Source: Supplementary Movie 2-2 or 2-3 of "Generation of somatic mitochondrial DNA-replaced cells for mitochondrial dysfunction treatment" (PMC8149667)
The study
The authors lower the mitochondrial DNA (mtDNA) of cultured cells, incubate them with mitochondria isolated from other cells, and study uptake and the fate of the donor mtDNA.

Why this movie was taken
It belongs to a four-part set on cells lacking all mtDNA (ρ0). C2C12 cells (mouse myoblast line) overexpressing PARKIN, a mitophagy protein, were treated or not with antimycin A and oligomycin (A/O), used to make ρ0 cells, and filmed with or without isolated mitochondria marked with DsRed2 (red). Part 2-2 is no A/O, with mitochondria; 2-3 is A/O, without mitochondria. Which applies here is unsure. Single panel, phase-type image with an overall reddish tint. Printed clock 0 to 38 h (end label 70 h), 77 frames, about 30 min apart. Scale bar 250 µm.

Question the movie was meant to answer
As part of the set, how do cells with or without mtDNA behave over time, and do they take up added mitochondria?

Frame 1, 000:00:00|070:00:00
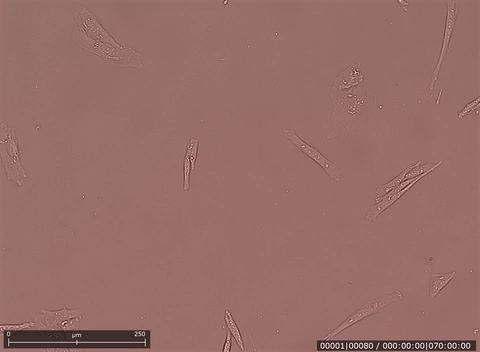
These are C2C12 mouse myoblasts, muscle precursors that crawl and divide while sparse and, in other work, fuse into myotubes when crowded and deprived of serum. Their mitochondria supply respiratory ATP, and mtDNA encodes core subunits of that machinery. These cells also overexpress PARKIN. Antimycin blocks complex III and oligomycin blocks ATP synthase, so together they collapse the mitochondrial membrane potential (PMC12337332). PINK1 then accumulates on the damaged organelles and recruits PARKIN, which tags them for mitophagy, and mtDNA goes with them. Cells emptied this way must live largely on glycolysis and usually need pyruvate and uridine to proliferate. Without A/O, PARKIN should stay mostly idle. The experiment asks how either state affects growth and movement, and whether cells take in donor mitochondria.

At the start the myoblasts are sparse, attached and apparently alive. Most are slender spindles, some with a broad, thin end that is probably a lamellipodium; a few are flatter, with granules and vesicles gathered around the nucleus. Several lie side by side, perhaps as recent sisters, but none is clearly rounded for mitosis. No DsRed2 speck is present, whereas the set's two movies with donor mitochondria already carry bright specks in their first frame. This is therefore most likely the A/O-treated dish without donor mitochondria (2-3), and uptake cannot be tested here; survival and division will be more telling.

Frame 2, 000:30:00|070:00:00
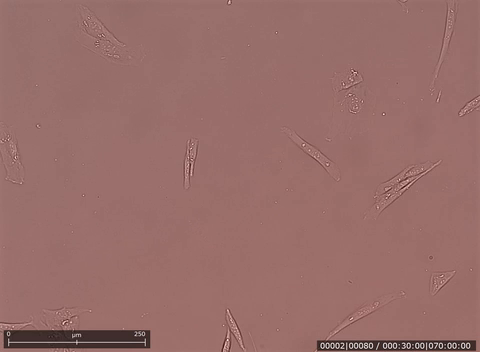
The myoblasts are remodelling their edges more than they are travelling: over this half hour most cell bodies shift only a few micrometres. That still takes actin turnover and ATP, but glycolysis can supply it, so it does not show whether respiration is intact.

The clearest change is in the flat pair. The upper cell has drawn its margin into a sharp, straight border against its neighbour, while the granules around both nuclei stay clustered. Actomyosin tension along that edge, with some loss of adhesion, would probably do this; the cell may be thickening as it pulls in, or simply settling its boundary with the neighbour. In the side-by-side group, one narrow tip has shortened or merged into the adjoining outline, whereas the flat cell near the scale bar has pushed out a thin process, so extension and retraction are both under way.

No cell has rounded, divided or died, and no distinct DsRed2 signal has appeared.

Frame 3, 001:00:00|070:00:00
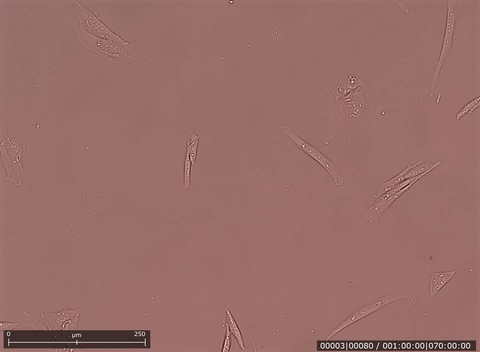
The flat pair is still renegotiating its shared border, and the upper cell's contraction did not run on toward rounding. Its straight, sharp edge has become uneven, while a thin, curved margin is now visible around the cell. That favours a local, reversible change in tension and adhesion over the sustained thickening suggested earlier. In the lower cell, the granules around the nucleus have loosened from a compact ring into a more open arc, perhaps because motors are moving vesicles along microtubules or because the cell has flattened. Granules alone cannot show mitophagy or donor uptake.

Among the spindles, protrusion is modest and mostly at the tips: the long cell near the clock has advanced its thin front, and the central spindle's broad end has reached forward and become ruffled, probably through actin assembly. In the short, side-by-side pair, one cell has drawn up its lower tip and shifted along its partner.

There is still no division, death or distinct DsRed2 signal.

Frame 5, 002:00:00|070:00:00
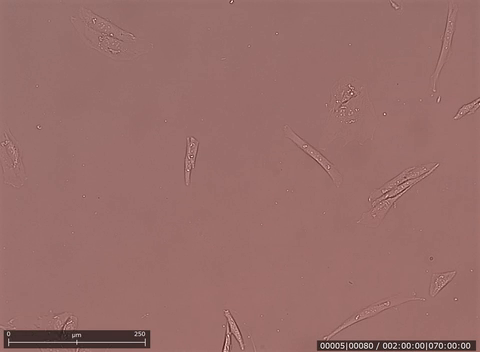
Several myoblasts have moved from edge remodelling to slow crawling, and the front and rear of a cell do not always move together. The long cell near the clock has pushed its leading process about 25 µm toward its triangular neighbour, narrowing it from a broad tip to a fine one. Its nuclear region has followed while the rear stays anchored, so the adhesions there have probably not yet released. In the side-by-side group, the lowest cell slides outward behind a broad, thin lamella, probably built by branched actin.

Elsewhere retraction balances extension: the short pair has shortened at both ends, and the flat cell by the scale bar has withdrawn its spread corner. In the flat pair above the group, the border has tilted and the two granule clusters have drawn closer, but both cells stay spread; contact alone does not indicate fusion.

This motility shows working actin and enough ATP, whether from respiration or glycolysis. No division, death or distinct DsRed2 signal appears.

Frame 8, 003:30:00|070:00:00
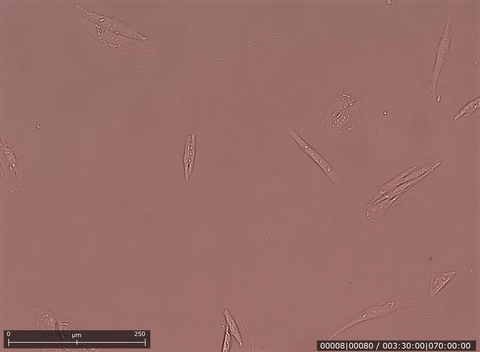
Some myoblasts now complete a crawling step. The spindle at the upper edge advances its lower tip about 15 µm and draws its rear in by at least 40 µm, its nuclear region following. This suggests that rear adhesions are releasing while actomyosin pulls the body forward. By contrast, the long cell near the clock withdraws its leading tip by about 15 µm early on and then holds it, broader than before. The tip had stopped about 12 µm short of the triangular neighbour, so no contact is seen, and a random collapse of the front is the simpler explanation unless a touch fell between frames.

In the side-by-side group, the upper cell pulls in its lower tip as the lowest slides outward, so the cells shear past each other rather than fuse. Above them, the flat pair develops a concave edge between anchored corners, as in cells with contractile actin arcs between adhesions. One continuous margin seems to enclose both granule clusters, so my "pair" may be a single cell.

No division, death or distinct DsRed2 signal appears; motility alone still cannot identify the treatment.

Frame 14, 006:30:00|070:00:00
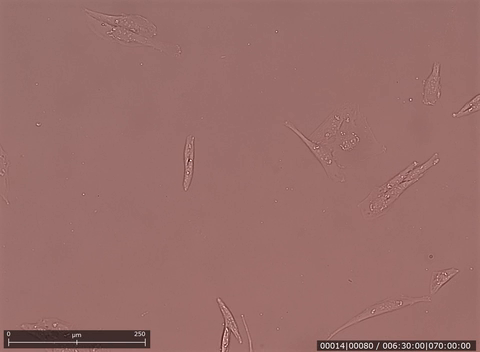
Contact is now shaping the myoblasts as much as crawling does. One margin of the flat cell reaches the neighbouring spindle, first at a narrow corner, then along a broadening front, and the spindle changes from a straight rod to an asymmetric, spread shape. Adhesion between the cells, probably through cadherins, could redirect actin and tension there, but the outlines stay traceable and nothing shows fusion. The two granule clusters separate as the upper region spreads, making two overlapping cells plausible again, though a binucleate cell remains possible.

The long cell near the clock regrows its front to just beneath the triangular neighbour's lower corner by 5.5 h and holds there until 6.5 h. It comes within about 10 µm without a resolved contact and does not recoil, which suggests that nearness to a neighbour is not what makes its front collapse.

The spindle at the upper edge draws its rear in by about 75 µm while its front fans into a lamella and gains only about 10 µm, so rear release outpaces advance and the cell shortens.

No division, death or distinct DsRed2 signal appears by 6.5 h, too early to infer a growth defect.

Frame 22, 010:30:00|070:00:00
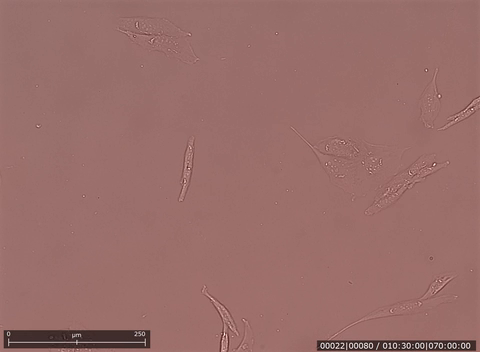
The flat cells and the neighbouring spindle are behaving as separate, overlapping myoblasts rather than fusing. Their three granule clusters stay distinct, and between about 9 and 10 h the upper cell gains its own sharp, oval outline. This makes the earlier binucleate reading unlikely. Increased cortical tension probably thickened that cell, perhaps as an early step toward mitotic rounding, though it may simply be pulling away from its neighbours. The spindle has spread its body but kept a thin, anchored tail.

Crawling continues elsewhere. The upper-edge cell, which had shortened, now advances its lamella about 40 µm toward the cell at the field edge, trailing a narrow tail. A refractile particle beside it stays put while the cell moves; it is too large for a single mitochondrion and does not show uptake. The long cell near the clock advances its front about 50 µm and slides under the triangular neighbour, which by 8.5 h has drawn its lower corner out to meet the passing cell's flank. The front keeps going and speeds up after 9 h, so this clear contact does not block migration.

By 10.5 h there is still no division, death or distinct DsRed2 signal.

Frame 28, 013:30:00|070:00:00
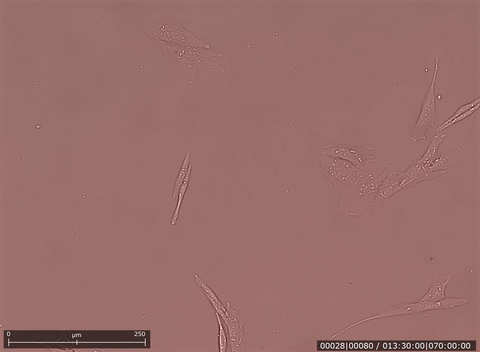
The spread spindle in the flat group finally releases its rear. Its long tail holds until about 12.5 h, is gone by 13 h, and leaves a thin thread on the dish about 70 µm away, probably a retraction fibre still held by old adhesions. Meanwhile a lamella at the opposite side of the group advances about 30 µm, so slow protrusion and abrupt detachment alternate. The three granule clusters remain separate, and the sharply outlined upper cell stays elongated, making my suggestion of early mitotic rounding unlikely.

The side-by-side group draws in its lower end by roughly 40 µm while its far ends splay into separate lamellae. The short central pair, which had overlapped into a single spindle outline, glides about 40 µm along its axis and by 12.5 h shows again as two cells sliding along each other. The upper-edge cell lengthens at both ends, so its tail is not merely a passive anchor.

By 13.5 h no cell has divided. C2C12 cells usually double in less than a day, so slowed cycling becomes plausible, but this small sample cannot establish it. No discrete DsRed2 signal appears.

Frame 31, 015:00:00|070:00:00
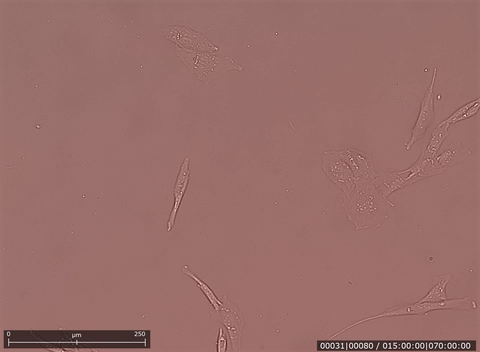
The flat group is moving by coordinated rearrangement, not fusion. Its leading cell pushes its lamella out about 25 µm, and its granule cluster follows by about 30 µm, so this is translocation of the cell body and not just edge spreading. Behind it, the sharply outlined upper cell swings its long axis steeply and flattens by 15 h. Its earlier thickening was therefore reversible, which is further evidence against mitotic entry.

The upper cell of the side-by-side group closes a narrow gap and by 15 h meets the spindle at the field edge end to end. Such chains are known from myoblast alignment before fusion, but contact alone does not show commitment to it. Nearby, the upper-edge cell draws its tail in by about 20 µm while its broad front collapses to a narrow tip around 14.5 h, probably as actin branching gives way to contraction.

The isolated flat pair crawls about 30 µm together, so adhesion may couple the two cells. There is still no division, death or distinct DsRed2 signal.

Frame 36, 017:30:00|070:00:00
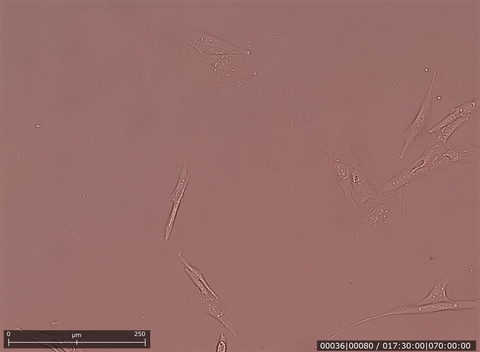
The myoblasts are increasingly lining up side by side as they crawl. At the field edge, the end-to-end contact seen at 15 h gives way to overlap: the edge spindle's tip advances about 20 µm and the neighbour's body slides alongside it, so that contact was not a stable chain. Near the lower field edge, a flat cell follows its spindle partner inward by about 25 µm and narrows into a tapered shape. Shared adhesions and steric guidance could produce this; alignment precedes fusion in myoblasts, but the outlines stay separate here. The spindle they leave behind, cut off by that edge, pulls in its tip and turns compact and refractile by 16 h; it keeps a tapered end, so this looks like contraction and thickening, not clear mitotic rounding.

In the flat group, the leader advances another 30 µm while the two followers narrow into a strip behind it, suggesting traction through cell contacts. The dark, refractile patch appearing between them by about 16 h is probably a thick fold or vacuoles, not identifiable donor mitochondria.

The upper-edge cell extends its lower tip about 20 µm with its tail anchored. No division, death or distinct DsRed2 signal is visible by 17.5 h, so slow cycling remains plausible but unproven.

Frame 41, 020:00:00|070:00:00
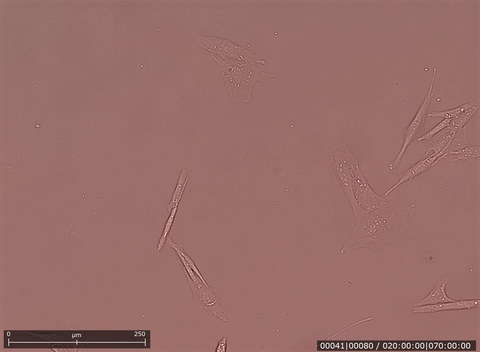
The long cell near the clock finally releases its tail, and the recoil is far faster than its crawling. Its thin rear still spans to the field edge at 19 h; by 19.5 h the cell has shortened by well over 100 µm, leaving a thread about 90 µm long on the dish. Tension probably built up along the cell as its front advanced against firm rear adhesions, until the tail snapped or peeled away, leaving a membrane fragment or retraction fibre.

Contacts are forming and breaking. The flat cell and its spindle partner advance about 25 µm and meet the central spindle tip to tip by 19 h, then slide alongside it. In the side-by-side group, overlapped cells splay into two separate tips, and a third draws back from the flat leader, so alignment there is not fusion. That leader pulls its margin into concave arcs between anchored corners, while the dark patch in its followers fades, favouring a transient fold or vacuole.

There is still no division, death or distinct DsRed2 signal by 20 h.

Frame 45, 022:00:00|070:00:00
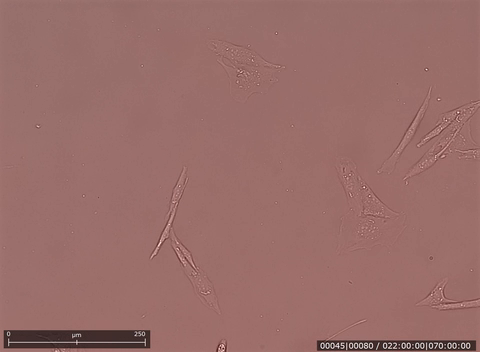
The upper-edge spindle is crawling by front spreading followed by rear release. Its lower tip advances and fans into a lamella by 21.5 h, while its tail pulls in by about 35 µm, fastest between 21 and 21.5 h; the front then draws back slightly. Actomyosin tension probably peels the rear adhesions once the new front is anchored.

In the side-by-side group, the lowest cell withdraws its tip by about 45 µm and one of the two splayed tips above also retracts, so the cells realign in a tighter bundle. In the flat group, the followers' rear moves in by about 20 µm while one develops a sharp, dark edge over the leader. This looks like crowding or overlap with raised tension at the border, not fusion, because the granule clusters stay apart.

The central spindle and its partner slide about 20 µm past each other. The thread left by the long cell persists with little shortening, so it is probably still adhered. By 22 h there is no visible division, death or distinct DsRed2 signal.

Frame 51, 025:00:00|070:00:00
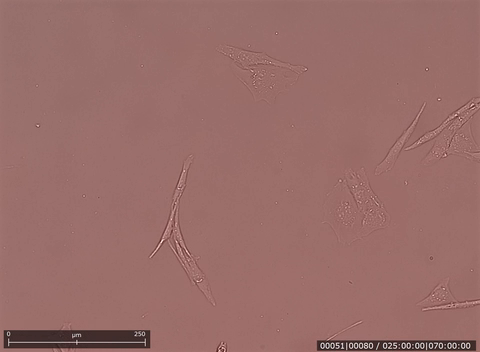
The flat group has lost its leader-follower order. The former leader spreads a new lamella along the followers' flank by about 24 h, and its granule cluster moves about 45 µm back up beside them. The nearest follower's cluster moves the opposite way, and its pointed corner retracts between 23.5 and 24 h. Their sharp border turns from crosswise to steep, so the cells are probably pivoting around a shared, tensed contact as polarity switches. This weakens my idea that the leader was steadily pulling the others; separate granule clusters still argue against fusion.

In the side-by-side group, the lower cell withdraws its tip about 50 µm and flattens, leaving a small remnant on the dish, while the upper one advances about 20 µm. The upper-edge spindle draws in its tail about 30 µm with little frontal gain, and the isolated flat pair again moves together, roughly 30 µm.

No division is visible by 25 h, whereas the set's dish without A/O or mitochondria already shows rounded cells and fresh pairs by this time, so slow cycling is now more plausible. No distinct DsRed2 signal appears.

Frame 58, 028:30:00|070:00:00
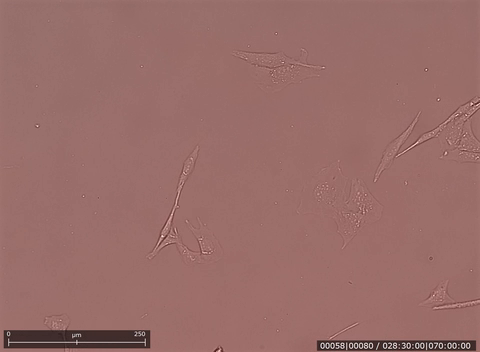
The central bundle is coming apart as one of its myoblasts changes direction. That cell spreads a lamella from its flank by 26 h while its old tip still holds. Between 27 and 27.5 h the tip withdraws, and by 28.5 h the cell is a flat arc with a concave edge. This order suggests that a new actin front forms first, then contraction releases the old end. The upper cell advances about 20 µm the other way, and the connection thins to a strand, so the earlier sliding did not lead to fusion.

The flat group keeps turning, which supports pivoting around shared contacts. The former leader's granule cluster moves about 55 µm outward, while the nearest follower's shifts about 45 µm into the vacated side behind a pointed process.

In the side-by-side group, the upper cell extends a thin tip about 25 µm to the nearby spindle as the lower one retracts. The compact, refractile cell at the lower field edge loses its tapered end between 27 and 27.5 h and then shows only a small bright, dark-rimmed cap, so it is rounding up or pulling out of view. No other cell rounds or dies and no distinct DsRed2 signal is visible by 28.5 h, so motility continues without evident proliferation.

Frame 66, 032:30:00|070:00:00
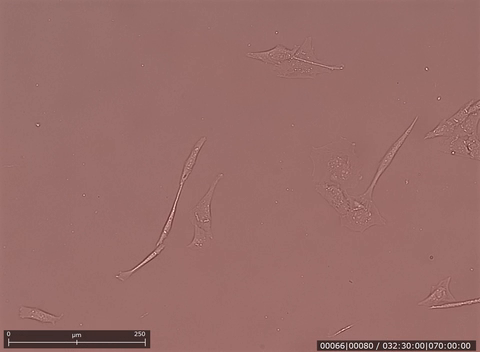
The myoblasts exchange contacts instead of keeping them. The field-edge group withdraws the thin tip that had reached the nearby spindle, gradually, by about 60 µm. That spindle pushes its opposite end about 30 µm, meets the flat group near 30.5 h and then fans out at the contact, probably by anchoring new adhesions there. Its rear stays nearly fixed, so the cell stretches more than it crawls.

The flat group continues to turn: all three granule clusters shift the same way round by about 30 to 60 µm and stay distinct, strengthening the pivoting idea over fusion.

In the central bundle, the curved bridge to the flat cells holds through 31 h and is gone by 31.5 h. The lower spindle extends about 60 µm and straightens end to end with the two spindles above it, as if losing the side pull let it polarise along one axis.

The cell by the scale bar frees its tail and crawls about 30 µm. At the lower field edge, the rounded cell appears as a bright, dark-rimmed, lobed body between 29 and 31.5 h and is out of view by 32.5 h. Lobes lasting that long suit blebbing and detachment better than division, but most of it lies outside the field, so its fate is open. No cell fully in view divides or dies, and no distinct DsRed2 signal appears.

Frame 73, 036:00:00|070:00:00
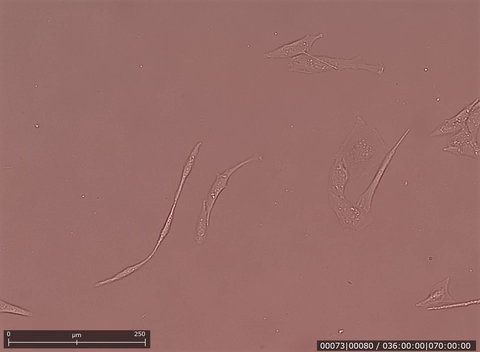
Several myoblasts become more elongated, with new fronts forming while old ends let go, though the field as a whole moves no faster than before. In the flat pair next to the central chain, the upper cell pushes its tip about 80 µm and its body follows by roughly half that, while its partner narrows behind. Near the upper edge, one overlapping cell extends a lamella about 75 µm, mostly after 33.5 h; its partner draws its opposite tip in by about 35 µm as a new corner grows.

The flat group keeps turning the same way, but around a widening cell-free gap. The attached spindle now pulls in its rear by about 25 µm, so its earlier stretch was probably the first half of a crawling step.

The central chain of three spindles lengthens by about 45 µm and its lower joint smooths; close apposition explains this without fusion. The long cell's abandoned thread collapses into a small particle by 34 h, probably as its last adhesions failed.

Still no cell in view divides or dies, and no distinct DsRed2 signal appears by 36 h.

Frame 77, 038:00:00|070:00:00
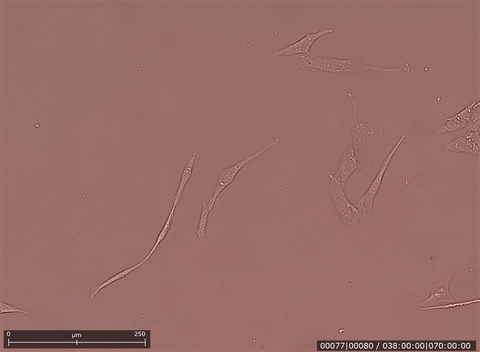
The myoblasts are still crawling persistently, and cells in contact now tend to move the same way. In the flat group, the outer cell draws its front into a narrow tip about 45 µm ahead and its granule cluster follows by about 40 µm. The follower moves about 30 µm behind it, so the earlier turning is giving way to movement in file, perhaps as contact biases polarity. Near the upper edge, the lower cell's tip and body both advance about 50 µm. The thin process its partner laid across it is gone by 37 h, consistent with overlap rather than fusion.

The central chain stops lengthening: one end gains about 20 µm while the other retracts similarly, so the joined cells shift together.

No division, death or distinct DsRed2 signal is visible in this interval, and the field at 38 h is as sparse as at the start. In the set's dish without A/O or mitochondria, dividing cells have nearly filled the field by the same time. Good motility with so little proliferation fits A/O-treated, mtDNA-depleted cells living on glycolysis without donor mitochondria, although mtDNA itself is not shown here.

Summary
These C2C12 myoblasts crawl by building an actin front, anchoring it, then using contraction to release the rear. From 0 to 2 h they mostly remodelled their edges. Full crawling steps appeared by 3.5 h. Rear release was often abrupt: a flat-group cell lost its tail between 12.5 and 13 h, and the long cell recoiled by over 100 µm between 19 and 19.5 h, leaving a thread on the dish.

From about 15 h contacts formed, slid and broke repeatedly. The flat group exchanged its leader (22 to 25 h), turned as a unit (25 to 36 h), then began moving in file. Three spindles made a lengthening end-to-end chain from about 32 h. Outlines and granule clusters stayed separable, so nothing demonstrated fusion.

No cell fully in view divided or died, and the cells stayed motile. One exception is unresolved: a cell cut off by the lower field edge turned compact and refractile from 15 h, rounded up after 27 h, showed bright lobes from 29 to 31.5 h and was gone from view by 32.5 h. It may have died and detached; division or leaving the field cannot be excluded. In the others the ATP supply sufficed for actin turnover, whether it came from respiration or, as known for ρ0 cells, glycolysis.

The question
The movie answers it partly. On behaviour, the cells survive, spread and migrate for 38 h with almost no proliferation: the share of the field occupied by cells stays near 9 to 10%. In the set's dish without A/O or mitochondria it rises from about 10% to 46%, with many rounded and paired dividing cells. Together with the absence of donor specks, and with the other three files matching 2-1, 2-2 and 2-4, this identifies the movie with good confidence as 2-3, A/O without mitochondria. Slow growth with intact motility is then the phenotype of A/O treatment, probably of lost mtDNA. mtDNA was not measured, lingering drug effects could contribute, and each condition is a single field.

On uptake, it gives no answer because no donors were added. The blank result is real, not hidden by the tint: no DsRed2 speck occurs in any frame, while specks are bright under the same tint in both movies with mitochondria, including their first frames. This movie is the no-donor control; uptake has to be judged in those two.

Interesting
1. The isolated flat pair travelled roughly 400 µm over 38 h while staying in contact or overlapping (0, 15, 25 and 38 h frames). Adhesion may couple their polarity and make migration more persistent. I am confident of the joint travel, but not of the mechanism. Compare tracks of single and paired cells, with cadherins blocked.

2. The triangular cell's nuclear region shifted only about 25 µm in 38 h while neighbours moved. Its edges were not inert: by 8.5 h it drew its lower corner out onto the passing long cell and later broadened along it. It could be senescent, strongly adherent, held by that contact or more energy-limited, for instance by uneven mtDNA loss. The small displacement is clear; the cause is a guess. Measure membrane potential, mtDNA and senescence markers in single tracked cells.

3. Shed tails persisted: the long cell's thread lasted from 19.5 h, slowly shortening, until it collapsed by 34 h. In other migrating cells under mild mitochondrial stress, fragments of damaged mitochondria move along retraction fibres into migrasomes and are discarded (PMC11157114). That function here is speculative; the thread is clear. Label membrane, tetraspanin-4 and mitochondria, and compare cells with and without A/O.

